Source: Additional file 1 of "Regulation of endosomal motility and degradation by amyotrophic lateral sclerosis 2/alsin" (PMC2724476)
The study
Loss-of-function mutations in ALS2 cause a juvenile-onset motor neuron disease. Alsin is thought to act on Rab5, a small GTPase of early endosomes. The authors culture neurons from wild-type and ALS2 knockout mice and examine the size, movement and fate of Rab5-positive endosomes.

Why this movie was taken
It is the wild-type reference for the live imaging. Hippocampal neurons from newborn mice were transfected with GFP-Rab5, which labels Rab5-associated endosomes; it is shown in grey, bright on dark. It is a single narrow panel showing a stretch of neuronal process (the text describes these measurements in dendrites), with the cell body toward the left. Widefield fluorescence, 60x water objective. The caption says the movie covers 5 min, so about 2 s per frame over 151 frames; the methods instead give 1 s intervals, so the frame interval is unsure. No clock is described. Scale bar (white line, upper right) 10 µm.

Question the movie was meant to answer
How, if at all, do Rab5-positive endosomes move along the process of a wild-type neuron, and in which directions?

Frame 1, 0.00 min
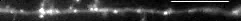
This stretch of hippocampal process, about 40 µm long with the cell body beyond the left end, is carrying a standing population of early endosomes. Rab5 in its GTP-bound form sits on their membranes and recruits the effectors that tether and fuse incoming endocytic vesicles; in the GDP form it is extracted into the cytosol. Both pools probably show here: GFP-Rab5 concentrates in discrete puncta, while a fainter continuous signal fills the shaft, as expected of cytosolic or finely dispersed protein.

The endosomes are unevenly spread. Single puncta lie a few micrometres apart along the outer shaft, whereas a brighter group crowds the part nearer the soma, where a thin side projection leaves the shaft. Such projections could be spines, filopodia or small branches, and endosomes may gather at their bases to receive internalised receptors. Each bright spot may be one large endosome or several that widefield optics cannot separate.

In other work, dynein and kinesins move early endosomes along microtubules, and dendritic microtubules of mixed polarity allow either motor to drive travel both ways. A single frame cannot show movement. The coming frames will test which endosomes stay anchored and which travel toward or away from the soma, with alsin, a Rab5 activator, intact.

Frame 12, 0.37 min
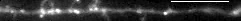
The wild-type process is now clearly transporting Rab5 endosomes while most stay parked. One endosome from mid-shaft barely moves at first, then jumps about 1.5 µm toward the soma by 0.13 min, halts briefly at the base of a thin projection, and runs on. It passes through the resident pair beside another projection and slows next to another stationary punctum, about 6 to 7 µm from where it started. The resident pair remains afterward, so this looks like passage, or at most brief contact, rather than lasting fusion. Whether the endosome now docks or fuses with its new neighbour is unresolved.

A second endosome seems to leave the bright cluster nearer the soma late in the interval and move outward by nearly 3 µm, as the cluster dims. Transport is therefore probably bidirectional.

The fastest steps, about 0.8 µm/s at 2 s per frame (double that at 1 s), together with their directedness, suggest motors on microtubules rather than diffusion. The motor is unidentified, since mixed-polarity dendritic microtubules would let dynein or a kinesin drive either run. The bright outer endosome stays put, suggesting anchoring or no engaged motor.

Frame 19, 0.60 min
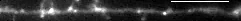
The endosomes are now shuttling and meeting over short distances rather than making long runs. The two adjacent puncta left by the earlier soma-directed run overlap briefly, then separate. One stays on the shaft while the other goes about 1 µm toward the soma and settles at the base of a thin projection. Their separation argues against lasting fusion, though overlap hides which was the traveller.

In the cluster nearer the soma, an endosome, probably the one that moved outward earlier, reverses and travels about 1 µm back, fastest around 0.5 min. It joins a neighbour in one compact bright spot that persists to the end. Reversal fits opposing motors taking turns, or one motor switching between microtubules of opposite polarity. Rab5-driven tethering or fusion could explain the joining, but so could close apposition.

The resident pair beside the other projection also converges, and its signal then stretches outward, perhaps as one endosome begins to leave. The bright outer endosome remains essentially anchored.

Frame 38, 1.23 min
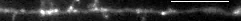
Endosomes that looked joined are coming apart again, and most steps stay near 1 µm. The resident pair separates by 0.63 min, as one endosome moves about 1.2 µm outward. From about 0.97 min it dims and spreads while signal grows in the thin projection on the opposite side, leaving a small spot about 1 µm off the shaft. Part of the endosome may have entered that projection, but the projection also changes shape, so membrane already inside it could explain the spot.

In the cluster nearer the soma, the compact bright spot splits by 0.83 min, and one endosome moves about 0.7 µm outward, then stops. This favours tethering or close apposition over lasting fusion, although an endosome could also have divided. Beside it, two puncta on opposite edges of the shaft close up into one by 0.67 min and remain together; apposition and fusion are both possible.

The mid-shaft punctum loosens into two weaker spots about 0.5 µm apart, then regathers by 1.23 min with little change in total signal, so Rab5 loss is unlikely. A faint outer punctum vanishes as a spot is caught in transit at 1.20 min and settles about 2.5 µm nearer the soma, probably a quick inward run at up to 0.8 µm/s at 2 s per frame. Another faint spot just outward of it beforehand could instead be the runner. The bright outer endosome creeps only about 0.2 µm inward, still effectively anchored.

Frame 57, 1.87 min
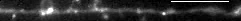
The soma-ward traveller has resumed its run, ending a long pause at the base of the thin projection. It holds there until about 1.33 min, drops back onto the shaft, and moves about 2 µm inward by 1.53 min, with one brief backward slip, to join the near-soma cluster, while its former neighbour stays behind. A pause followed by a directed run fits cargo releasing from a local tether, or a motor re-engaging with a microtubule.

Near the resident pair's site, a dimmer endosome makes a round trip, about 1 µm outward by 1.47 min and back by 1.60 min, so motion without net displacement also occurs on one stretch of shaft.

Within the cluster, one endosome shifts inward by 1.77 min. The outer one, probably the traveller, then disappears from its position as a larger, brighter spot forms about 1 µm nearer the soma by 1.87 min. This could be Rab5-driven tethering or fusion, but earlier joined spots separated, so fusion remains unproven.

In the side projection closest to the soma, diffuse Rab5 signal condenses into a spot about 1 µm off the shaft, which persists. An endosome may have entered or formed there, although reshaping of the projection could contribute. The bright outer endosome remains anchored.

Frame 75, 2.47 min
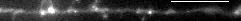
The bright outer endosome has finally been mobilised, so its long anchorage was reversible. It covers roughly 2.4 µm toward the soma in starts and stops. It shifts about 0.3 µm by 1.97 min, holds until 2.07 min, steps 0.5 µm by 2.17 min, holds again, then runs about 1.2 µm between 2.20 and 2.30 min, reaching 0.3 µm/s at 2 s per frame. At 2.37 min it slips back outward by nearly 0.2 µm, waits, and sets off again by 2.47 min. Bursts that quicken, pauses and one short reversal argue against free diffusion and against a steady slow drift. Probably a motor works against residual tethers or opposing motors; purified dynein and kinesin sharing one vesicle can by themselves produce runs, pauses and reversals (PMC10662051).

In the projection closest to the soma, the endosome that had settled off the shaft returns to it by 2.07 min and then spreads into the shaft signal. The faint projection remains, favouring movement of membrane out of it over its retraction.

Within the near-soma cluster, the elongated bright spot becomes compact and round, while its smaller inner neighbour stays distinct. Rounding could follow fusion, but tight apposition or reorientation would look alike.

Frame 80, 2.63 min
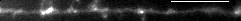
The bright outer endosome is still being carried toward the soma in steps. It jumps about 0.5 µm, stalls at 2.53 min, then advances in growing steps of roughly 0.2, 0.3 and 0.4 µm, for a total near 1.4 µm. That averages about 0.14 µm/s at 2 s per frame, faster than its average over the preceding half minute because it now stalls less. The stall again shows short runs alternating with pauses, although intermittent tethering or opposing motors could cause them. It crosses the base of a thin projection without stopping or entering, and nears a dim resident punctum; whether they make contact is not yet clear.

In the near-soma cluster, the compact round endosome holds its place until 2.57 min, bulging slightly toward a projection at its outer side, then stretches inward along the shaft and nearly bridges the gap to its smaller neighbour by 2.63 min. A motor may be pulling out its membrane, or one of two tightly apposed endosomes may be separating. The earlier rounding therefore remains weak evidence for fusion.

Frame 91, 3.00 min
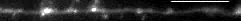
The formerly anchored outer endosome has broken into a sustained run toward the soma, covering about 8 µm. It advances only about 0.7 µm by 2.70 min, drawing level with the dim resident punctum, then accelerates to roughly 0.5 to 0.7 µm/s (at 2 s per frame) until 2.80 min and continues at about 0.35 µm/s. The resident remains behind, so their contact was passing rather than lasting fusion. Smooth, unreversed progress fits a motor on a microtubule, probably dynein or a kinesin on an oppositely oriented track. The abrupt speeding up suggests that a tether or opposing motor let go. It passes one projection base at 2.93 min and reaches the opposite projection's base, where the resident pair sat, by 3.00 min; stopping or fusion there is untested.

In the near-soma cluster, the bridge toward the smaller neighbour is gone by 2.70 min. The larger endosome later shifts about 0.5 µm inward and rounds up close beside its neighbour, still distinguishable from it.

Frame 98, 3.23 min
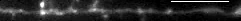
The larger endosome of the near-soma cluster leaves the shaft for a side projection at the cluster. It slides about 0.7 µm inward by 3.03 min, turns sideways, and by 3.10 min sits roughly 1.2 µm off its shaft position, then holds there. Its smaller neighbour stays at the base, so the two had not fused. The directed entry and stop suggest motor delivery followed by capture, perhaps myosin on actin or a microtubule entering the projection. The projection carried a steady faint Rab5 signal from the start of the movie, so the endosome entered an existing structure; a newly formed or reshaped one is not needed to explain the move.

The long-distance traveller pauses at the projection base it had just reached, edges about 0.6 µm inward by 3.13 min, then resumes its soma-ward run. The best match afterward is a dimmer, elongated spot covering 1.5 to 2 µm per step, nearly 1 µm/s at 2 s per frame; smearing during exposure could explain its dimming. It passes another resident punctum and nears the cluster by 3.23 min. The pause therefore looks like temporary tethering or motor switching, without lasting fusion.

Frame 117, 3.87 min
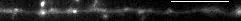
The long-distance traveller runs through the near-soma cluster instead of ending there. At 3.33 min the punctum at the side projection's base swells and brightens as the traveller's elongated spot disappears. By 3.37 min a compact endosome has emerged on the soma side, leaving a punctum at the base. The simplest reading is passage without lasting fusion, though the two could have exchanged identities or membrane. It halts briefly about 1.7 µm beyond the base, advances another 2 µm by 3.53 min, about 0.3 µm/s at 2 s per frame, then slows and parks near the next projection's base, probably recaptured by a tether or losing motor drive.

As the traveller arrives, the endosome in the side projection dips roughly 0.4 µm toward the shaft, returning by 3.43 min; it is retained but not rigidly fixed.

A second endosome condenses at the resident pair's site by 3.43 min, waits until 3.67 min, then accelerates soma-ward. By 3.83 min it has probably reached the resident punctum about 3.3 µm inward, which brightens; docking or fusion is undecided. Farther out, a small endosome leaves the dim resident punctum at 3.40 min and steps about 2 µm soma-ward, with a pause, to park at mid-shaft by 3.80 min. All three runs are soma-ward.

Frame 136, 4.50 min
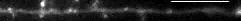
Rab5 endosomes now make short steps and separate, with no further long runs. The parked long-distance traveller edges about 0.3 µm outward by 4.13 min, reverses, and moves roughly 1.3 µm toward the soma by 4.27 min. It passes the nearby projection's base without entering, pauses, then creeps about 0.3 µm further by 4.50 min. Its parking was therefore reversible, consistent with a weak tether or competing motors.

The second traveller's meeting with the resident punctum also proves temporary: the bright spot elongates by 3.97 min, splits from 4.00 min, and ends as two dimmer puncta about 0.75 µm apart. That favours docking or close apposition over lasting fusion, although fusion followed by division remains possible.

At the base of the near-soma side projection, the bright punctum resolves by 4.10 min into two dimmer spots at opposite edges of the shaft, about 0.5 µm apart. Two puncta had stacked there early in the movie before closing up, so this again suits reversible apposition, though division is possible. A fainter endosome also appears about 1 µm soma-ward of the base by 3.93 min and starts inward from 4.40 min. The endosome inside the projection stays captured.

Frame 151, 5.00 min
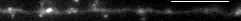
The endosome held in the near-soma side projection is released back into the shaft, so its capture lasted over 1.5 min but was reversible. It creeps about 0.3 µm toward the shaft by 4.83 min, re-enters abruptly by 4.90 min, and by 4.93 min lies about 1.3 µm from where it had been. It edges another 0.2 to 0.3 µm outward by 5.00 min, still compact and bright. The projection's faint signal is the same as before the endosome entered it, which favours cargo exit over retraction. Slow creep before a jump suggests a tether yielding, then a motor, perhaps switching from actin to microtubules, taking over.

The small endosome that had stepped inward to mid-shaft now runs back outward from 4.60 min, about 1 µm by 4.67 min. It then blurs into the shaft signal, and the punctum at the next outer projection's base, where it came from, brightens by 4.83 min. Its return is likely; fusion is unproven. The long-distance traveller stays parked, while the faint endosome from the cluster's base moves on soma-ward and has probably reached it by 4.93 min.

Overall, these wild-type endosomes move bidirectionally, with intermittent runs, long pauses and reversible capture; the longest clear runs go soma-ward.

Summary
This wild-type process carries a standing population of Rab5 endosomes. Most are parked at any moment, and a few are released into motor-like runs. Around 0.37 min, one mid-shaft endosome ran 6 to 7 µm toward the soma while another moved about 3 µm outward. From 0.4 to 1.9 min, movements were mostly steps of 1 to 2 µm with reversals, and endosomes that met often separated again. The bright outer endosome stayed nearly anchored until about 2 min, advanced in short bursts with pauses and one small backward slip, then broke into a fast run after 2.70 min. It passed residents and emerged beyond the near-soma cluster by 3.37 min, probably covering about 26 µm in all before parking. Its identity is less certain where it blurred or overlapped others. Another endosome entered an existing side projection around 3.1 min and returned to the shaft by 4.90 min. Motors on microtubules, opposed by tethers, probably explain this stop-and-go traffic. Lasting fusion was never demonstrated.

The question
Rab5 endosomes do move along this wild-type process, in both directions, with long pauses between runs. Resident puncta hold position as the travellers pass, so the runs are not drift. Soma-ward transport is clearest: the outer endosome advances from its early position (0.00 and 1.23 min) to about 4 µm nearer the soma by 2.63 min, then runs to the cluster by about 3.3 min, at up to about 1 µm/s at 2 s per frame. Outward movement is shorter, seen around 0.37, 0.63, 0.80 to 0.87 and 4.60 to 4.67 min. Some endosomes reverse, one small one apparently shuttles out of a resident site and back (3.40 to 4.83 min), and some enter or leave side projections (3.23 and 5.00 min). A soma-ward bias would match that reported for GFP-Rab5 in dendrites of other hippocampal cultures (PMC6304382). The movie answers the question clearly for bidirectionality, but only partly for directional bias and speed. It shows few endosomes in one process, overlaps obscure identities, and the uncertain frame interval could double every speed.

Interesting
Endosomes repeatedly pause at projection bases (about 0.6 to 1.3 and 3.0 min). Local actin might tether them there: in other hippocampal dendrites, actin patches often lie at spine bases and strongly influence where lysosomes stop (PMC6669925). Confidence is moderate, because projections are numerous and pauses could coincide by chance. Mapping pauses against labelled actin and microtubules, with a randomised-position control, would test this.

A bright endosome entered a side projection and returned after more than 1.5 min (3.10 to 4.90 min). This may be reversible delivery or collection of membrane cargo. I am fairly sure of the entry and exit, since the projection was visible before, between and after them, but not of the projection's identity or the motor. Imaging it with a membrane fill, a postsynaptic marker and internalised receptor, while inhibiting myosin V or VI, would help.

The outer endosome moved in quickening bursts before its long run (about 2.0 to 2.8 min), suggesting that a tether yielded or opposing motors lost out. The change of pace is clear; its cause is a guess. Faster two-colour imaging with microtubules, combined with acute dynein or kinesin inhibition, could separate these explanations.

